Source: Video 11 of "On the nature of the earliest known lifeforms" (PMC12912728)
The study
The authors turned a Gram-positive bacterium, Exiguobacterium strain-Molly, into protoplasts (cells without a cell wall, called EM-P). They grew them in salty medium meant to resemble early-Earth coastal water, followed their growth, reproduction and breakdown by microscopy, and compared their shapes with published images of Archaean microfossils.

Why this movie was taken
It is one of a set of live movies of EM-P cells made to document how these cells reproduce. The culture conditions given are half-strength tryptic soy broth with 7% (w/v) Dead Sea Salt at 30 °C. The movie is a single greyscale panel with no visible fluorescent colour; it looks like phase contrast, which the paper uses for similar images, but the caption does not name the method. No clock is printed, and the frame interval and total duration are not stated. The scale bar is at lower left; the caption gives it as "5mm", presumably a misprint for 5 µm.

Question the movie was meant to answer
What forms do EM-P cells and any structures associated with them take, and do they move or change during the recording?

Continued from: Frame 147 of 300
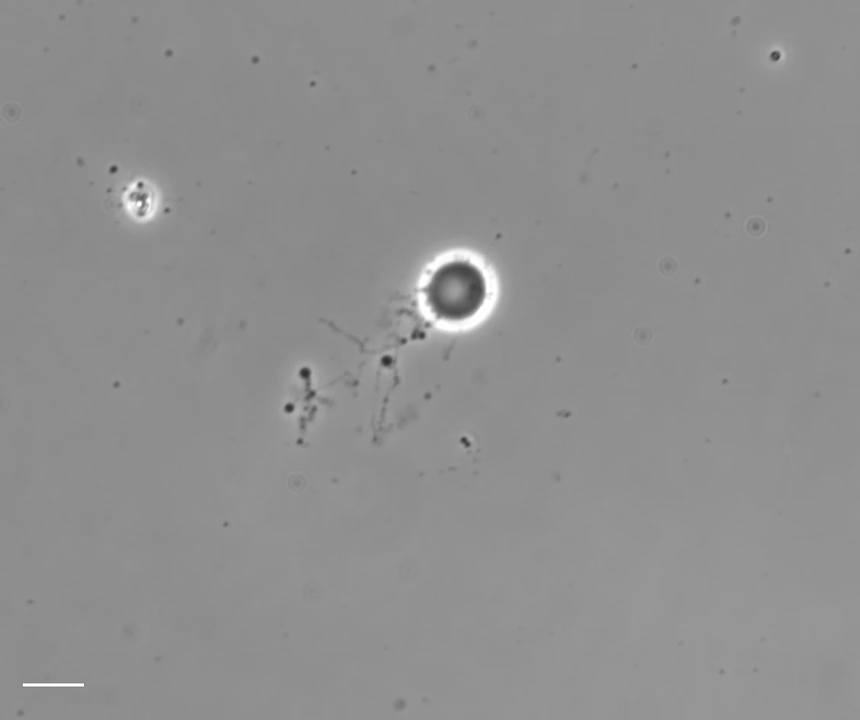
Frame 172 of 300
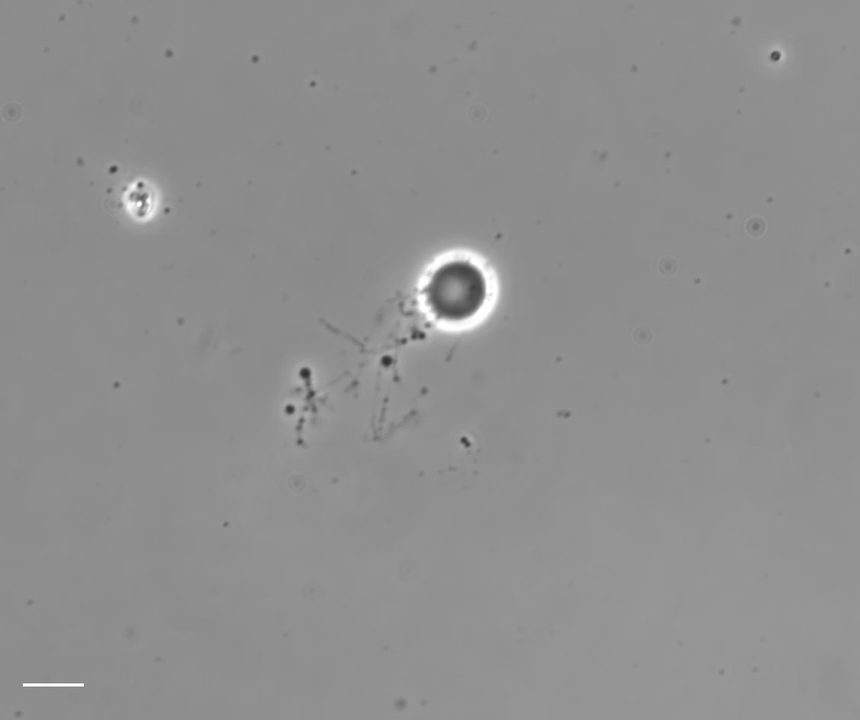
The network is still fluctuating about its anchors, and the return of the detached-looking patch beside the two descending strands shows that it had not torn free. It first stays blurred, then sharpens into a curved band and finally into a narrow granular line, carrying a denser bead, that runs from the strands' lower tip toward the small body nearby. A sheet turning edge-on could look like this, but so could a flexible beaded tube coming into focus. I leaned too far toward a film earlier: this view fits a string of small vesicles about as well. The small body shifts by about half a micrometre and a faint line briefly links it to the patch, so it may be loosely tethered to the line's far end, though no lasting junction is resolved.

In the outer cluster, side beads swing out as a hook and fold back while the dense bodies hold. The loop against the large cell straightens, then bends again. Beyond the cell, the tethered body swings over to the far side and ends close to its tail's fixed end, so the tail can no longer be traced, as expected if the pair points toward or away from the viewer or the tether folds. The large cell stays round, with no visible budding or release.

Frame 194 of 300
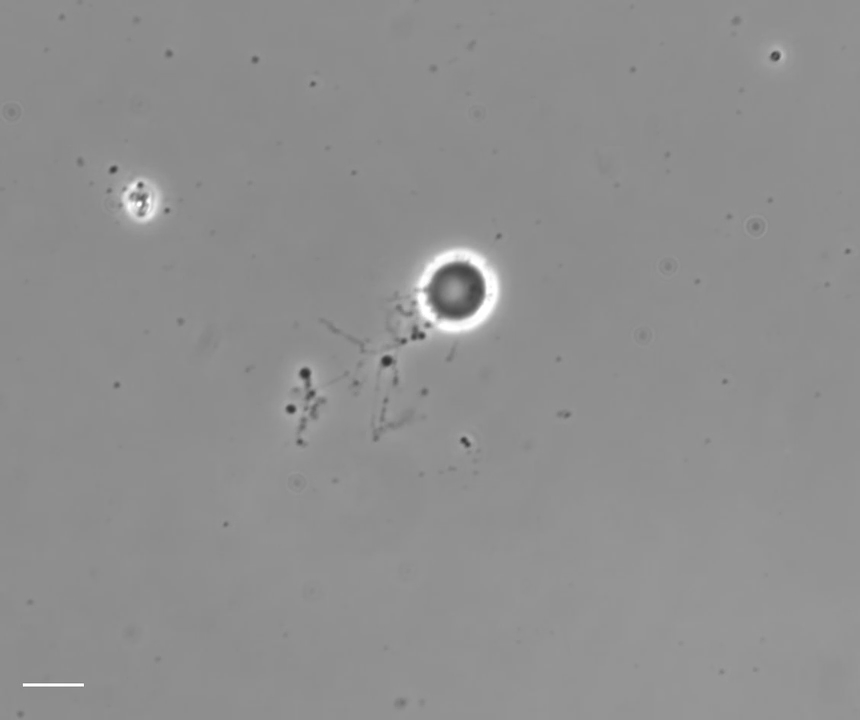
The network is still only flexing. The material hinged at the lower tip of the two descending strands goes from a narrow granular line to a blurred patch with a denser spot, then back to a broader, hazy band that stops short of the small body nearby. That body keeps wobbling over about 0.4 µm without leaving its place, whereas two of the large dense bodies of the network do not measurably move. It is therefore held loosely rather than stuck flat to the glass, as a slack tether to the band would allow, although no link is resolved at the end of this interval. The switch between granular line and hazy band still fits either a folding sheet or a vesicle string moving through focus.

Against the large cell, the bent loop briefly opens into strands reaching outward, then curls back, so its outer part is free to swing while its inner end stays near the halo. In the outer cluster, the side material splays, shows separate beads, then regathers around unmoved dense bodies. The large cell stays round, with no visible budding or release.

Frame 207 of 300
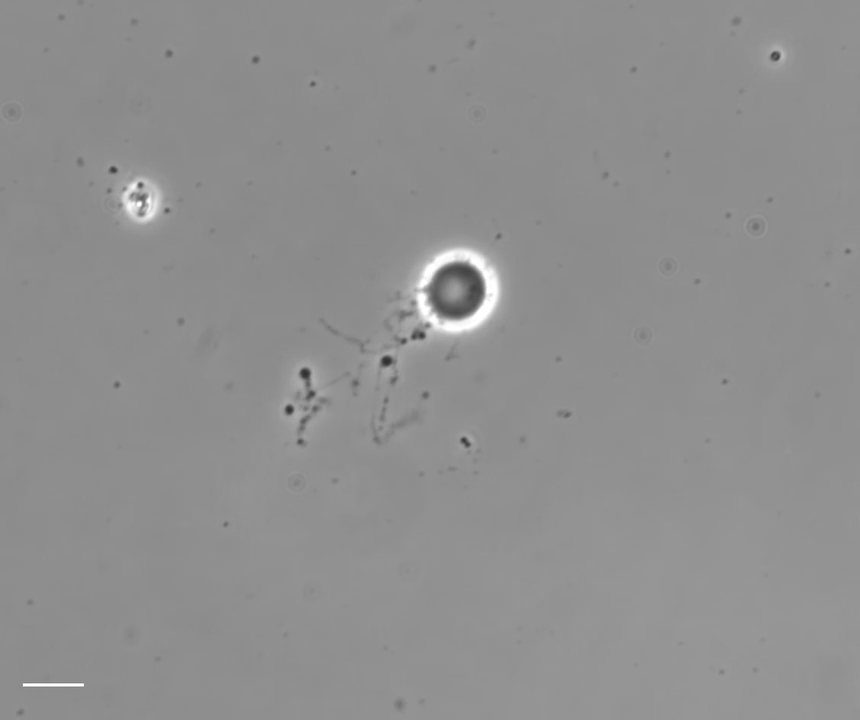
The network is still only flexing, and material lost from view keeps returning, which fits thermal motion of an existing soft structure rather than new budding. The film beside the two descending strands smooths from a granular band into a hazy patch, then narrows again, staying hinged at their lower end. That end now looks rounded, as if the strands join through a small bend, supporting the mobile fold suggested earlier.

In the outer cluster, the side beads swing out and then line up obliquely with the lower chain, whose end bead stays put. This probably reflects folding or overlap, not fusion. The strand below the large cell opens into a fork again, while the loop at the cell's edge straightens and recurls.

Beyond the large cell, the tethered body comes back into focus, now hanging on the side away from the cell, with its tail still running to the same fixed end. The large cell stays round and unchanged, so the origin of the network, budding or lysis, remains unresolved.

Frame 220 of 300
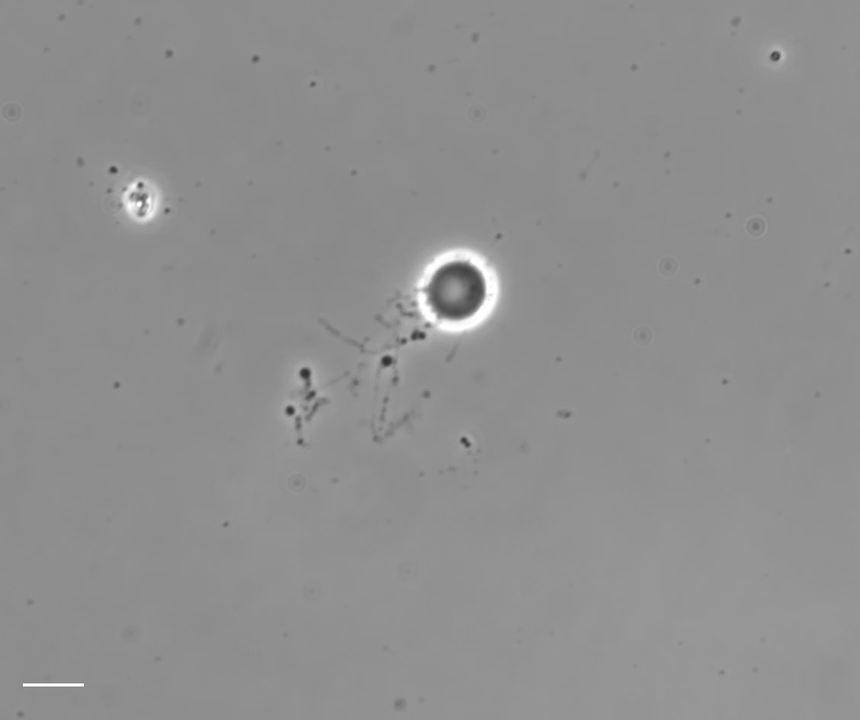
The network is still only flexing, and the outer cluster now settles one uncertainty. The side beads that lined up with the lower chain swing away as a hanging fringe, gather, then form a separate oblique strand, while the chain straightens to its unmoved end bead. The alignment was therefore overlap, with no fusion. The material hinged at the two descending strands' tip sharpens from a hazy patch into a thin granular line. This view favours a flexible string of vesicles, though a sheet turning edge-on remains possible.

Against the large cell, the loop compacts and then splays into short strands, and the fork below it closes to a line again. The tethered body beyond the cell swings back to the cell's side, pivoting on the fixed far end of its tail. Such a reversible swing about a fixed point needs no motility. The large cell stays round, with no visible budding or release.

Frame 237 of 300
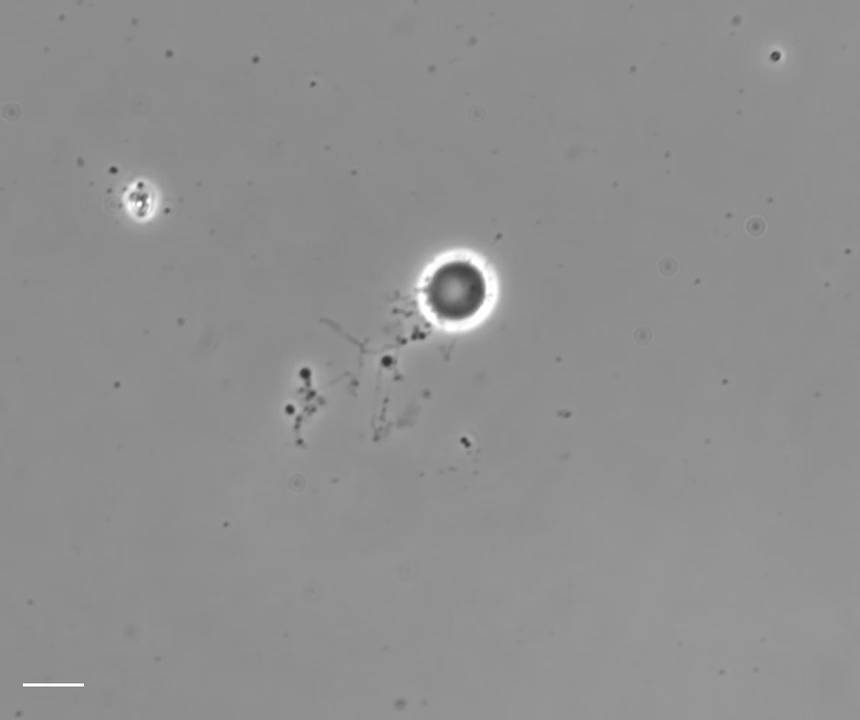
The network is still only bending, and nothing is visibly added to it or lost from it. In the outer cluster, the oblique strand folds inward and breaks up optically into separate beads crowded against the main chain, while the large dense bodies and the chain's end bead stay put. Its beads seem to be small, distinct bodies on a pliable link, since they regroup without merging.

The material hinged at the two descending strands' tip goes from a granular line to a hazy patch that seems to stand clear of the tip. It has looked detached before and then returned, so tilting out of focus is more likely than release. This broad view moves the balance back toward a folding sheet, but a defocused vesicle string could match it.

The thin strand from the filament junction toward the bridge is clearer, supporting one connected structure. The fork below the large cell reopens. Beyond the cell, the tethered body swings on around its fixed tail end and blurs as it leaves the focal plane. The large cell stays round, with no visible budding.

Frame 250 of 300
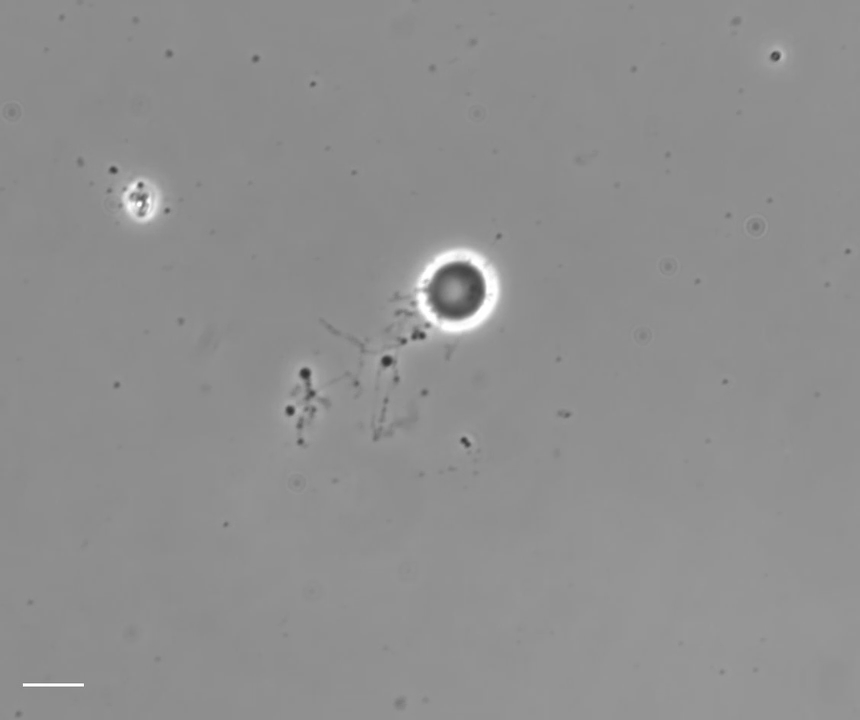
The network is still only flexing, and the hazy material beside the two descending strands rejoins their lower tip. It had seemed to stand clear, but now reappears as a granular band running out from the tip and broadening into a wedge. The gap was therefore probably a focus effect rather than release. A narrow base with a wide, diffuse end slightly favours a floppy sheet hinged there, though a vesicle string partly out of focus could match it.

In the outer cluster, the crowded side beads draw into an oblique strand, then swing outward as a blurred hook, while the dense bodies and the main chain's end bead hold.

On the large cell's opposite side, a small body that barely moves seems to have a faint line running back toward the halo. This may be a membrane tether, which would fit budding, but the halo hides its base. The large cell stays round, with no visible budding.

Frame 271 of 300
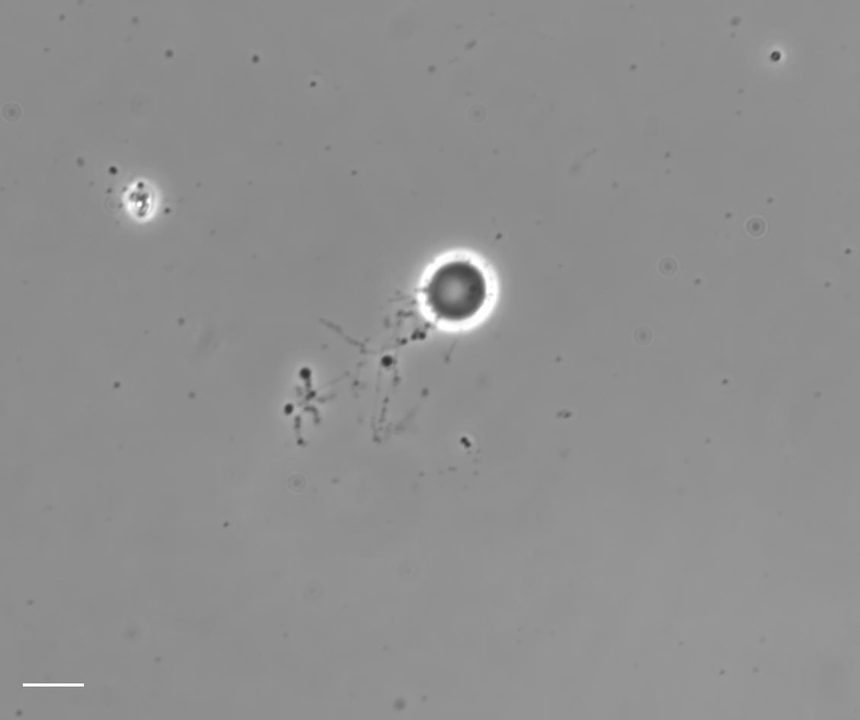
The network is still only flexing, and the outer cluster now shows its branching more plainly. Its side material, crowded and blurred for most of this interval, opens into a short beaded arm that curves away from the main chain, while another strand points toward the bridge. The arms seem to meet near a common centre, so the cluster is probably a branched set of flexible strands rather than one folded chain. The dense bodies and the chain's end bead hold, and no bead visibly fuses or leaves.

The material hinged at the two descending strands' tip thins from a wedge into a faint oblique band, again reversible. The fork below the large cell closes to a line, and the tethered body beyond the cell comes back into focus, still swinging from the fixed end of its tail.

The faint line from the large cell's halo to the small body opposite the network persists, which strengthens the case for a tether, though its base stays hidden. The large cell remains round, so neither budding nor lysis is witnessed.

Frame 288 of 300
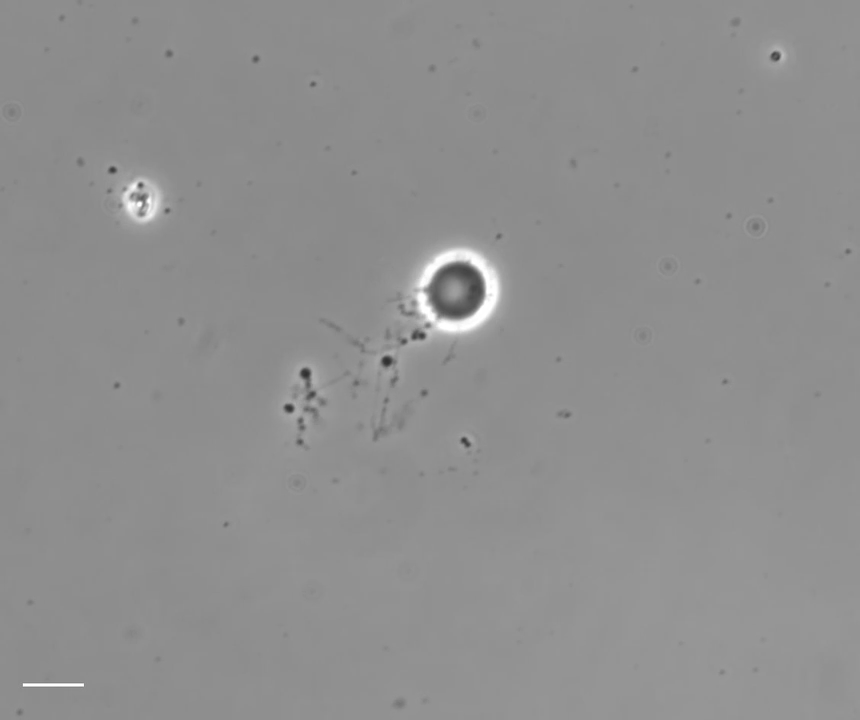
The network is still only flexing, and the outer cluster's branched outline turns out to be a passing posture. Its curved side arm breaks up optically into separate beads, which then crowd back against the main chain. The dense bodies and the chain's end bead hold their places, and the chain's own beads become easier to tell apart. This fits beads joined by pliable links, with no sign of fusion, but the common centre suggested earlier is no longer clear, so branching remains probable rather than shown.

The two descending strands close into a sharper V at their lower tip, while the hazy material beside them broadens again without separating, as a hinged sheet or a defocused vesicle string could do. The fork below the large cell reopens, and the beaded loop at its edge recurls.

The large cell keeps its size and roundness, so its membrane appears intact. With no visible budding or lysis, the network was probably formed before the recording, or changes too slowly to see here.

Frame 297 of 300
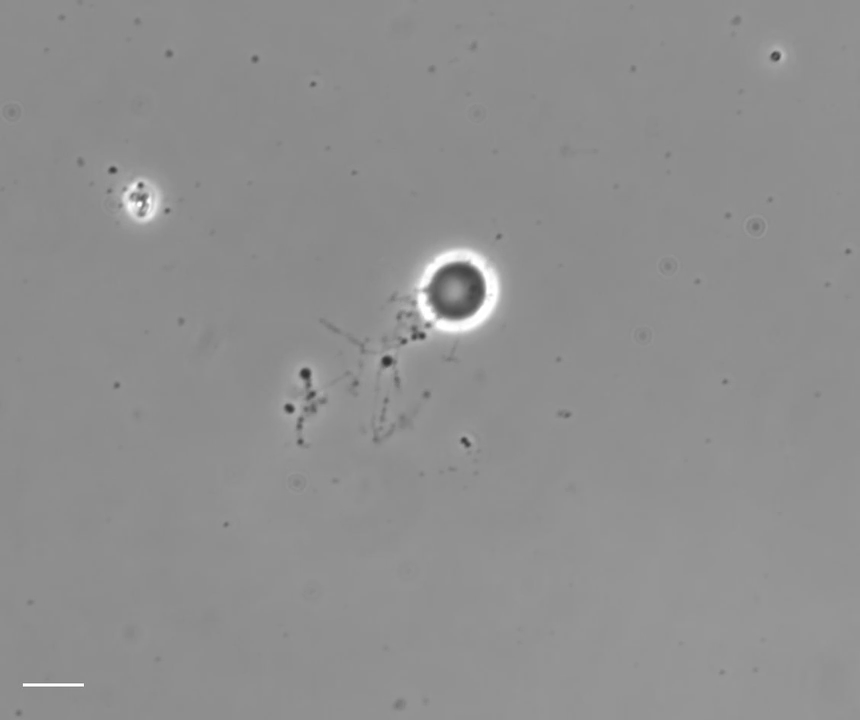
The network ends the recording as it began, a soft structure shaken about fixed points with no net remodelling. The hazy material at the two descending strands' lower tip draws into a band. A faint band then seems to run from it to the small body nearby, which wobbles but keeps its place. A slack tether between them is the likeliest reading, since such a link has appeared before, though chance overlap remains possible.

In the outer cluster, the side beads fold in while the chain's beads keep their order and its end bead holds. The strand below the large cell now ends in a short crosspiece, probably its fork seen from another angle. The loop at the cell's edge sharpens into a hook, then reads as separate beads. Beyond the cell, the tethered body swings round to a new side of its fixed tail end.

The large cell stays round, so its membrane probably remains intact. Flexible, linked vesicles and strands are well supported here, but budding and lysis both remain possible origins, because neither was seen happening.

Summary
EM-P has no peptidoglycan wall, so membrane tension and osmotic balance set its shape. The large cell stays a near-sphere about 4.4 µm across (if the bar is 5 µm) from frame 1 to frame 297, so its membrane is probably intact. Beside it lies a network of thin filaments, beaded chains and dense bodies, already present at frame 1. The strands bend and fold reversibly; two of the three largest dense bodies do not measurably move and the third only wobbles, so they are probably stuck to the glass or held by several tethers. The outer beaded chain bows by frame 35, straightens by 48 and keeps its end bead in place to 297. The material hinged below the two descending strands alternates between hazy patch (61), granular band (134) and thin line (220). Beyond the cell, a small body swings throughout on a 2–2.5 µm tail whose far end never moves. Such undirected motion fits thermal agitation of soft membrane. Nothing visibly grows, divides, fuses or is released. The frame interval is unknown and the file holds only about 70 distinct images, so slower change cannot be excluded.

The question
The movie answers this partly. It shows the forms well: a large spherical cell, a smaller granular cell, dense bodies, thin filaments and strings of beads (frames 1, 61, 220). It also shows movement: the filaments and chains flex reversibly (10, 48, 134, 220, 297), and loosely held bodies wobble or swing on tethers, while the cells and anchored bodies hardly move. The changes are of posture and focus, with no lasting remodelling. How the network formed is not answered. A dark strand with a bead at its outer end crosses the large cell's halo to the cell edge throughout, so some network material probably touches the cell, but membrane continuity is not resolved. Earlier work on EM-P describes filaments that bead into strings of daughter cells and later detach (PMC10963365), and a companion movie (Video 12) shows a beaded string reaching an intact cell. Another (Video 7) shows branched, beaded strands on the debris of a lysed cell. Budding and lysis therefore both fit, and neither was seen happening. As a record of reproduction, the movie shows possible products but no reproductive event.

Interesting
1. The beads keep their order through repeated bending, so pliable links probably join them (fairly sure). They could be a membrane tube arrested partway through beading, or vesicles on lysis threads. A membrane dye with electron tomography would show continuity; photobleaching one bead would test whether lipid exchanges along the links.

2. The dense bodies differ in size and contrast from the fine beads. Some may hold cytoplasm and DNA, making them potential daughters, while the beads may be nearly empty (a guess). DNA and membrane staining, then long imaging of the dense bodies in fresh medium, would test viability.

3. The body beyond the large cell is tethered, not free: it is already there at frame 1 and swings on a tail whose far end stays put to 297 (112, 172, 207, 237). It covers roughly half a circle, back and forth, with no full turn, which fits thermal swinging better than a rotating flagellar motor. The tail is probably a membrane tether stuck to the glass, but whether it was once part of a longer string is uncertain, because no detachment was seen. Membrane labelling and time-lapse from an earlier stage would test this; flagellar staining would check the alternative.

